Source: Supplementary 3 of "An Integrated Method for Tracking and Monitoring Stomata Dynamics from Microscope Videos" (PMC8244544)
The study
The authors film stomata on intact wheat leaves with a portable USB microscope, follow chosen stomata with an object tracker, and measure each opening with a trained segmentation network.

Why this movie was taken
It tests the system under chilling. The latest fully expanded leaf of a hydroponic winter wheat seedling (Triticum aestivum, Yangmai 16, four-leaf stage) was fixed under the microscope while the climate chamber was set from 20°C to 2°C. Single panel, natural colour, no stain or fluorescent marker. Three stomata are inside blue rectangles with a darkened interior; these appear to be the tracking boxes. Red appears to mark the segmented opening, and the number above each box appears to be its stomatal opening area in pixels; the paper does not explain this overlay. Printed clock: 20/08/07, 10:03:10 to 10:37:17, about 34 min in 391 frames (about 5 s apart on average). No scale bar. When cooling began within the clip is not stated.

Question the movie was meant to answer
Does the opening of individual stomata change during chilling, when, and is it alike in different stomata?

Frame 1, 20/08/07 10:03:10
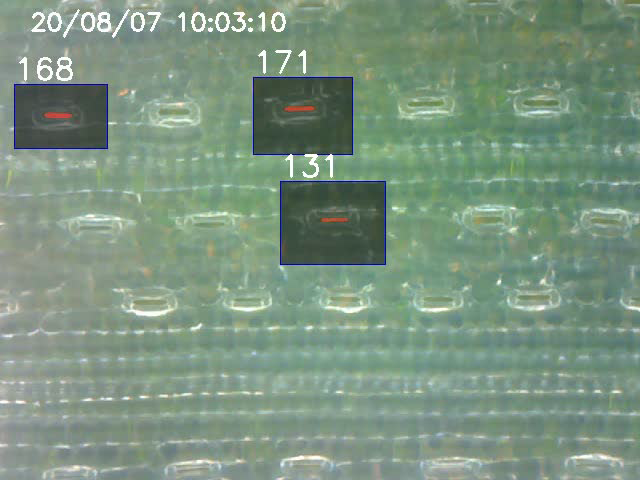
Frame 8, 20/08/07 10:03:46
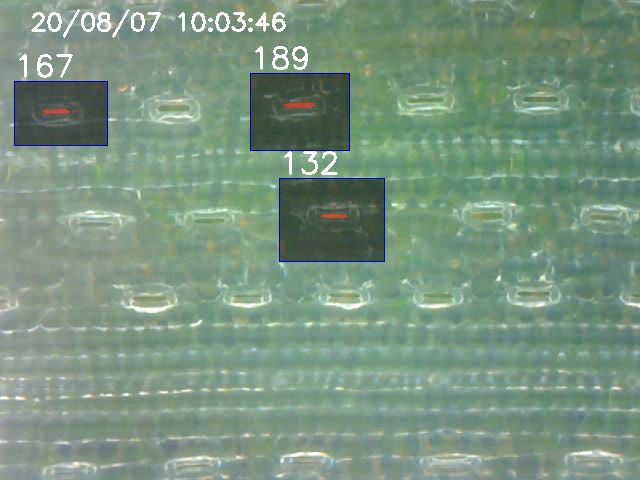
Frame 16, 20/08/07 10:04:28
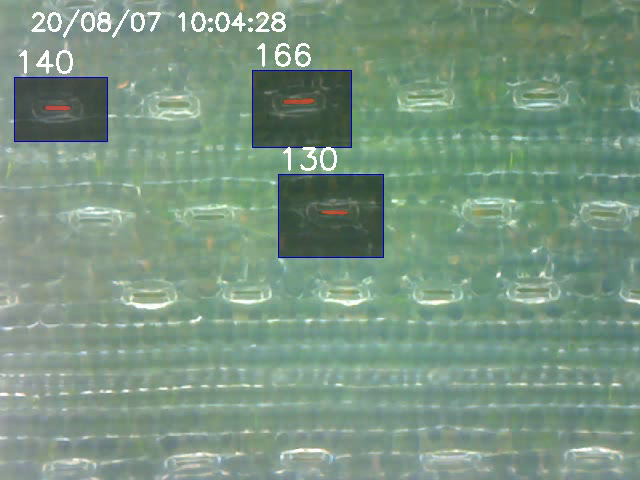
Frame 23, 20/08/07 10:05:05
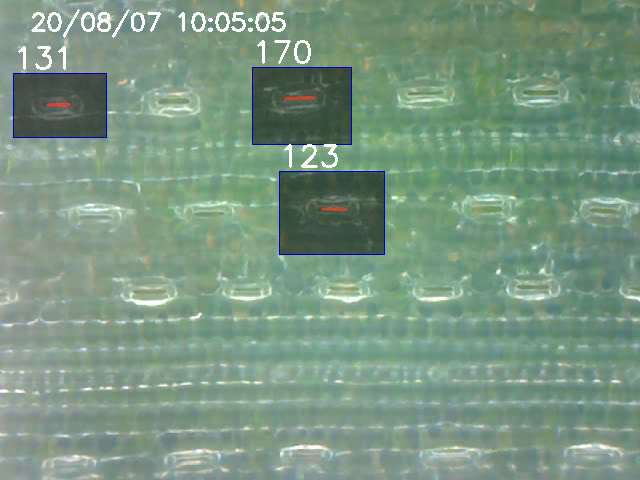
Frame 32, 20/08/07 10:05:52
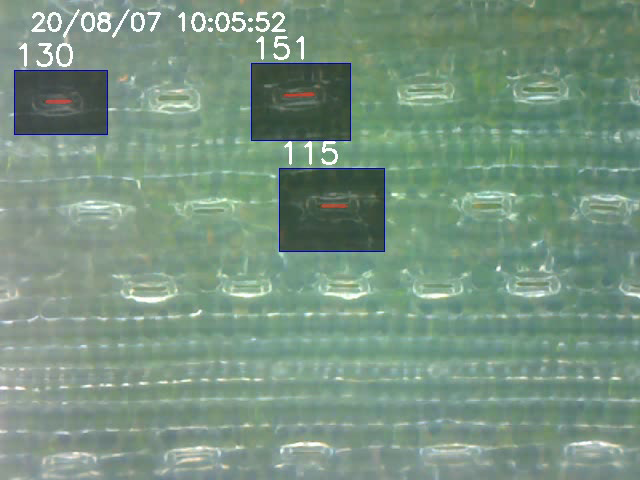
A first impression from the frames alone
The leaf's slow cross-leaf drift reverses as the first narrowing ends and nearly stops as tracked pores are lost. In the overview frames, the stomatal files and tracking boxes drift together across the leaf from 10:03 to about 10:08. They then turn round, drift back until about 10:20 to 10:21, and then stay nearly still. The shift is roughly 3 percent of the frame width each way, estimated by eye. The field also creeps along the leaf, mostly between about 10:10 and 10:21. The turnaround falls close to the levelling-off of the first narrowing, and the standstill close to the loss of the first two tracked outlines. The notes place the roughly 1 percent approach of the files in the same return phase, about 10:08 to 10:21. The notes do not describe this reversal. One hypothesis is that leaf thickness or water content changes with guard-cell turgor. Another is that the drift records thermal movement of the clip, stage or air, and so gives an unintended clue to when the chamber temperature changed. Either could help time the missing cooling onset. The match is one coincidence in one clip and does not show cause.

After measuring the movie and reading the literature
Drifting wheat leaf turns as pore closure pauses
In one filmed wheat leaf, a slow sideways drift turned round within about a minute of the moment when most of its breathing pores slowed their closing, and the leaf surface then narrowed by about 1.4 percent; the cause was not tested, and the clip appears to be the paper's drought experiment filed under the chilling label.

What cannot be tested comes first: there is one leaf, no inert target, no pump, water or temperature log, and the paper's only other movie does not show the event (0 of 1). Cause is therefore inferred.

The first reader saw the leaf surface drift, turn near 10:08 and nearly stop near 10:20. That is real. Registered to landmarks outside the tracking boxes, the surface moves 20 pixels one way, turns at frame 56 (10:07:58) and returns 19 pixels by frames 201-212.

The drift hides a change of shape. From frame 55 to 205 the surface narrows 1.4 percent across the leaf but about 0.2 percent along it. Clip slip or refocusing alone would not do that; cross-leaf water loss, or curling about the long axis, would. No tilt was detected, but with limited power.

Do pores change then too? In 12 untracked stomata, pore area breaks at a median of frame 51, with 9-12 of 12 inside frames 44-64 depending on method, and a break fits better than steady decay in 11-12 of 12. But five pores were already nearly closed. Of seven still open, five paused or widened, two kept shrinking, and four clearly closed again later. Only two of 12 clearly re-widened. A second width measure was too noisy to confirm the break. Pore breaks fall at or just before the leaf's, so shrinkage is not shown to lead. The later match is weak: contraction stops near frame 204, pores level near 232.

The label matters. The text calls this movie chilling, yet the drought figure (Fig. 7b) carries its date and start time and the chilling figure (Fig. 6a) carries those of the movie filed as drought. The two movies appear swapped, which removes the basis for using the drift to time cooling. In the other movie the leaf widens 0.9 percent while pores close steadily.

My best reading (about 0.5) is that leaf water status changed near 10:08 under root-applied PEG, with falling epidermal turgor briefly easing the squeeze on some pores. Against it, the first closure came with slight widening. The main rival is movement from the pump and changing solution, which might also mark PEG arrival. Leaf movement alongside a pore transient is already reported in cucumber (PMC13353751); what is left as new is the anisotropic narrowing with a partial pause in one wheat leaf. Fig. 7a shows the pause without comment; I found no mention of drift or shrinkage. The deciding test is the same run with an inert target, a logged pump and a leaf thickness gauge.

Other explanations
Mechanical action of the PEG circulation (pump, changing solution level or weight), with pores changing separately: 0.2. For: Fig. 5 shows inlet and outlet on the plant container; could stop at a set time. Against: does not itself narrow the leaf 1.4 % or slow pores, though it could mark PEG arrival. Untested.
Leaf roll or tilt rather than in-plane shrinkage: 0.3 for the scale change alone; may itself follow water loss, so it overlaps the main reading. For: foreshortening acts in one direction (cos 9.6 deg = 0.986), and sharpness changed differently across the field. Against: no keystone, but working distance is unknown, so that test has limited power.
Chance agreement of one drift turn with one pore slowing: 0.12. For: one event in one leaf; absent in the other clip. Against: four measures break within about a minute.
Light or airflow step near 10:08: 0.1. For: small blue and green changes around frames 45-70. Against: no sharp brightness step.
Thermal movement marking chamber cooling (first reader): 0.06. For: slow, smooth drift. Against: figure clocks put this clip in the drought experiment; the clip dated as chilling has no reversal.
Tracking or segmentation artefact as the source of the reversal: under 0.03; landmarks lie outside the boxes.

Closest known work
Nearest: PMC13353751 (passages opened), cucumber: small rapid leaf warming gives transient 'wrong-way' stomatal opening, and microscopy shows leaf-surface movement at the same time, attributed to epidermal turgor. Same: leaf motion under a microscope alongside a pore transient. Left as new: a drift reversal with about 8:1 cross-leaf narrowing, and a closing pause in some pores, in one wheat leaf probably under root PEG.
PMC9983753 (passages opened): same wheat group and method, PEG; closure starts within 5 min; no leaf movement or shrinkage in the passages read.
PMC3779832 (abstract only): vein cutting in sunflower gives a transient wrong-way response.
PMC7598327 (abstract only): bulliform cells shrink in dehydrating maize leaves.
PMC8244544: source paper.

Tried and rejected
Aliased registration strip dropped. Red-mask area: blended colour and drop-outs, used only for loss times. Half-depth slit width: jumps between bright lines, did not confirm a common break. Steady exponential decay instead of a break: tested and beaten in 11-12 of 12 stomata. A leaf-wide pause: narrowed, as 5 of 12 pores were nearly closed and 2 of 7 open ones kept shrinking. Standstill equals full closure: rejected, pores level near frame 232. Keystone test: null, limited by unknown working distance. Thermal clock for cooling: not supported, given figure clocks.

